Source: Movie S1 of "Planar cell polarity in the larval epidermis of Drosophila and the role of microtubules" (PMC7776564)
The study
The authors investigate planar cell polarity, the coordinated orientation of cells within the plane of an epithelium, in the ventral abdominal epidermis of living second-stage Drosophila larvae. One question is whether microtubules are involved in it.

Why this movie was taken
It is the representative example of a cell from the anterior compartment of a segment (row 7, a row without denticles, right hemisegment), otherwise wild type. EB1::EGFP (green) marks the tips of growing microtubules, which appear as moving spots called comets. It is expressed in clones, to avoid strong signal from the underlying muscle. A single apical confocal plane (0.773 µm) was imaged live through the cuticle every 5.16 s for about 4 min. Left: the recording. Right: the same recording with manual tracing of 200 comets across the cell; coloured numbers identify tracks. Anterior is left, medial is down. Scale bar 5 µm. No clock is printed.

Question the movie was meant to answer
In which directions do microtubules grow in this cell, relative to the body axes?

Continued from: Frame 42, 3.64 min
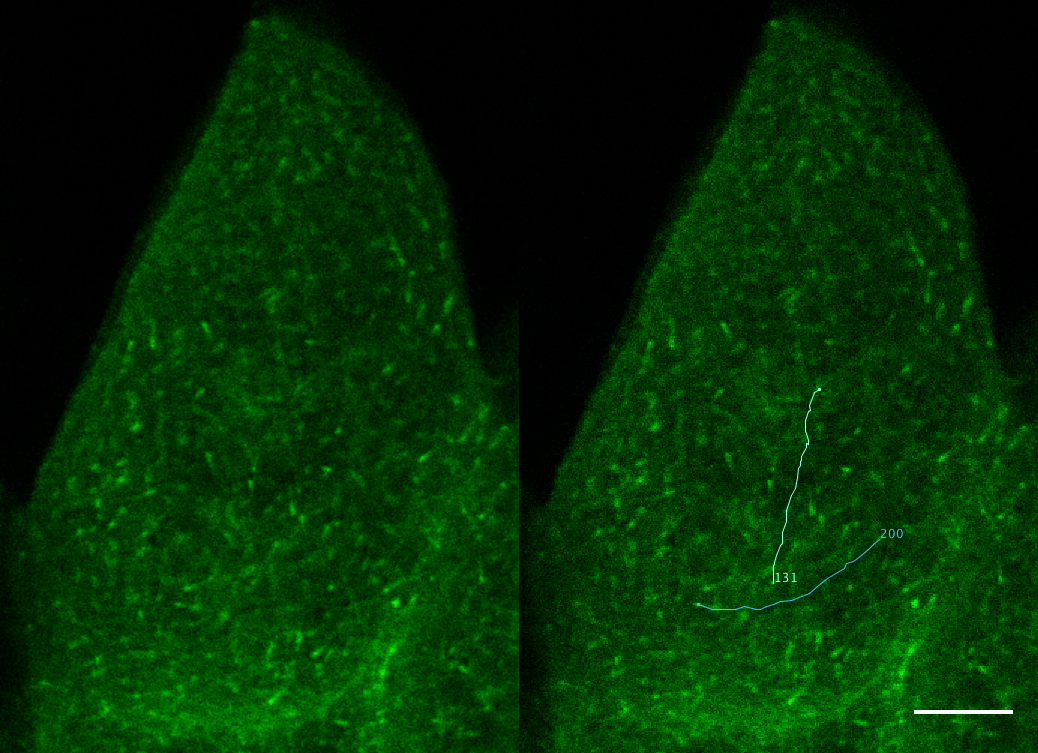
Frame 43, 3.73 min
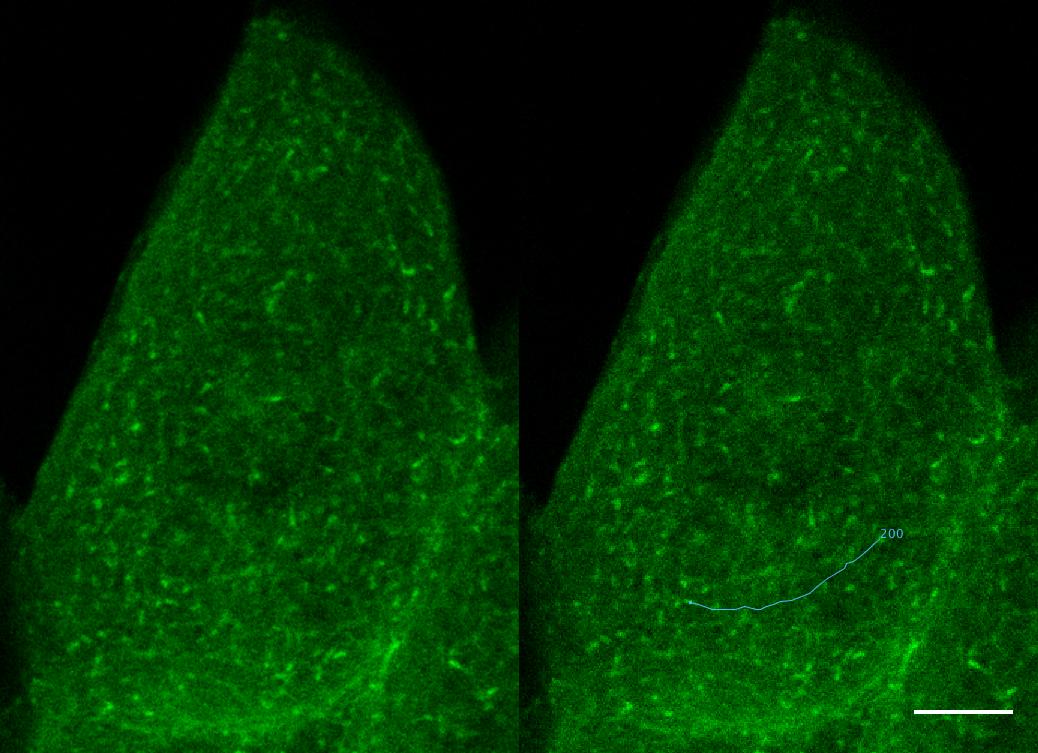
Microtubule 131 has probably stopped growing in the cell interior. Its track ends after about 10 µm of mainly lateral growth, with no distinct EB1 comet left where its tip was, roughly 9 µm or more from the anterior and posterior borders. If this is catastrophe, cell-border contact did not trigger it. Its slowing and posterior veer just beforehand would suit a tip losing its stabilising GTP-like cap, but 131 had recovered from similar slowdowns, and a tip leaving the plane would look the same.

Tip 200 survives, adding about 0.4 µm anteriorly and slightly laterally at roughly 0.08 µm/s, little more than half its previous pace. The two fates therefore differ, though one end cannot settle whether growth is controlled locally.

Untraced comets remain dense throughout the cell. Near the posterior border, a few now lie almost crosswise to that border among others parallel to it, so any cortical guidance is loose. This still shows their axes, not their headings.

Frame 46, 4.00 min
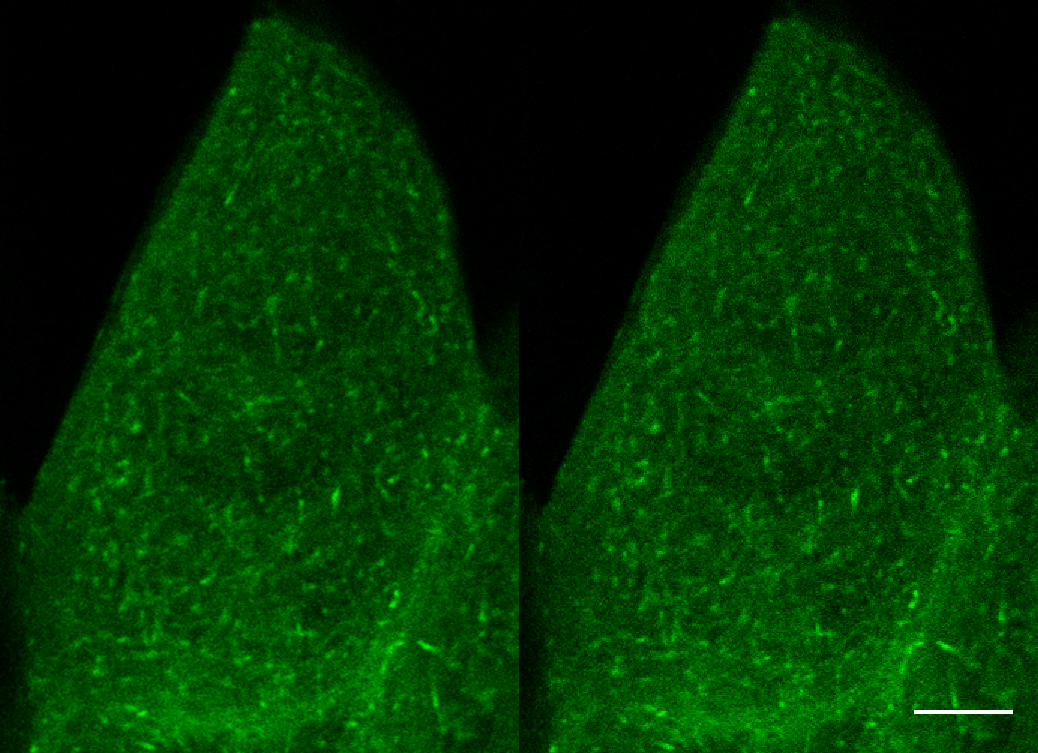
Microtubule 200 recovers from its slow step, growing anteriorly and slightly laterally at about 0.14 and then 0.11 µm/s. Its slowing as 131 ended was therefore a brief dip, which slightly favours local control of growth over a cell-wide change in tubulin. Its trace then disappears after about 12 µm, some 6 µm from the anterior border. If this is catastrophe, border contact did not cause it, but loss from the plane or the end of tracing in the last frame could look the same.

Untraced ends keep the array mixed: on the posterior side of the centre, one bright comet appears to grow laterally while another, about 2 µm away, grows medially, at roughly 0.1 µm/s.

Over 4 min, plus ends grew anteriorly, posteriorly, medially and laterally, often side by side, so this apical array is not a uniformly oriented track. It does have a loose axis: of 191 traced runs, 119 lie nearer the mediolateral than the anteroposterior axis, split evenly between lateral (59) and medial (60). The anteroposterior minority goes anteriorly 43 times and posteriorly 29, a difference that chance could give.

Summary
Microtubules in this epidermal cell form a dense, dynamic apical network whose plus ends keep growing, stopping and being replaced. Each EB1 comet reports an end adding tubulin. Growth was abundant at 0 min, and by 0.18 min neighbouring ends were already heading in opposite directions. Traced ends averaged about 0.08 µm/s, most between 0.06 and 0.11. Tips make unusually long steps just before 1.51 and 2.40 min, where a frame is probably missing, so apparent bursts there are not real. From 0.5 to 2 min, tracks began and ended at scattered sites, with no single visible organiser; catastrophe probably ended many, but tips leaving the thin plane would look the same. Opposing ends met repeatedly: by 1.96 min, 52 had grown past its meeting point with 178, whose track ended. Six nearby ends ran anteriorly around 2 min while others in the cell opposed them. From 2.31 min the traced sample ran out, although untraced comets stayed abundant to 4.00 min. Microtubules 131, 152 and 200 held fairly steady courses for about 9 to 12 µm. The array thus turned over continuously, keeping a loose mediolateral axis without adopting one polarity.

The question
Plus ends grew in every direction in the plane, but not equally. Of 191 traced runs measured from start to end, 119 lay closer to the mediolateral axis (59 lateral, 60 medial) and 72 closer to the anteroposterior axis (43 anterior, 29 posterior). An even split between axes is unlikely (p about 0.001, treating tracks as independent). The shared axis tilts about 25° from mediolateral, from lateral-posterior to medial-anterior, parallel to the cell's anterior edge; the shapes of comets across the whole recording lean the same way. Mediolateral headings are balanced, and the anterior excess could be chance (p about 0.12). In this cell, then, microtubules grow mostly across the anteroposterior axis, with no clear plus-end bias along it. Opposite headings at the same time are plain in 33 against 27 (0.18 to 0.53 min), 100 against 98 and 137 against 97 (1.33 min). A small bias cannot be excluded from one cell, and the result cannot show whether microtubules are required for polarity.

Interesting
1. *Border guidance and cell shape.* The 11 runs within 1.5 µm of the posterior border lie at a median of 14° to it, with both headings; farther inside, over 5 µm away, the median is 48°. Tip 170 turned to follow this border by 2.49 min without slowing. Cell shape may set the microtubule axis without setting polarity; in fly embryos, apical microtubule alignment follows epithelial cell shape [PMC5093320]. Fairly sure of the alignment, less of its cause, since some comets lie crosswise. Test: measure angle against distance from a membrane-marked border, in cells of different shapes.

2. *Scattered, sometimes shared starts.* Tracks start throughout the cell; 175 and 176 diverged from nearly one spot (1.78 min), whereas 199 and 200 started together and both ran anteriorly. Dispersed nucleation or branching sites are possible; chance or rescue could explain the pairs. Low confidence. Test: co-image EB1 with γ-tubulin or the minus-end protein Patronin, and map regrowth after cold depolymerisation.

3. *Uneven pace and interior endings.* Tip 131 stalled and recovered repeatedly, while 131, 152 and 100 ended far from the anterior border. Local regulation or microtubule encounters may control growth. The pauses are fairly clear, their cause uncertain. Test: fast volumetric imaging of EB1 with labelled tubulin, to separate catastrophe and contact from tilt out of plane.

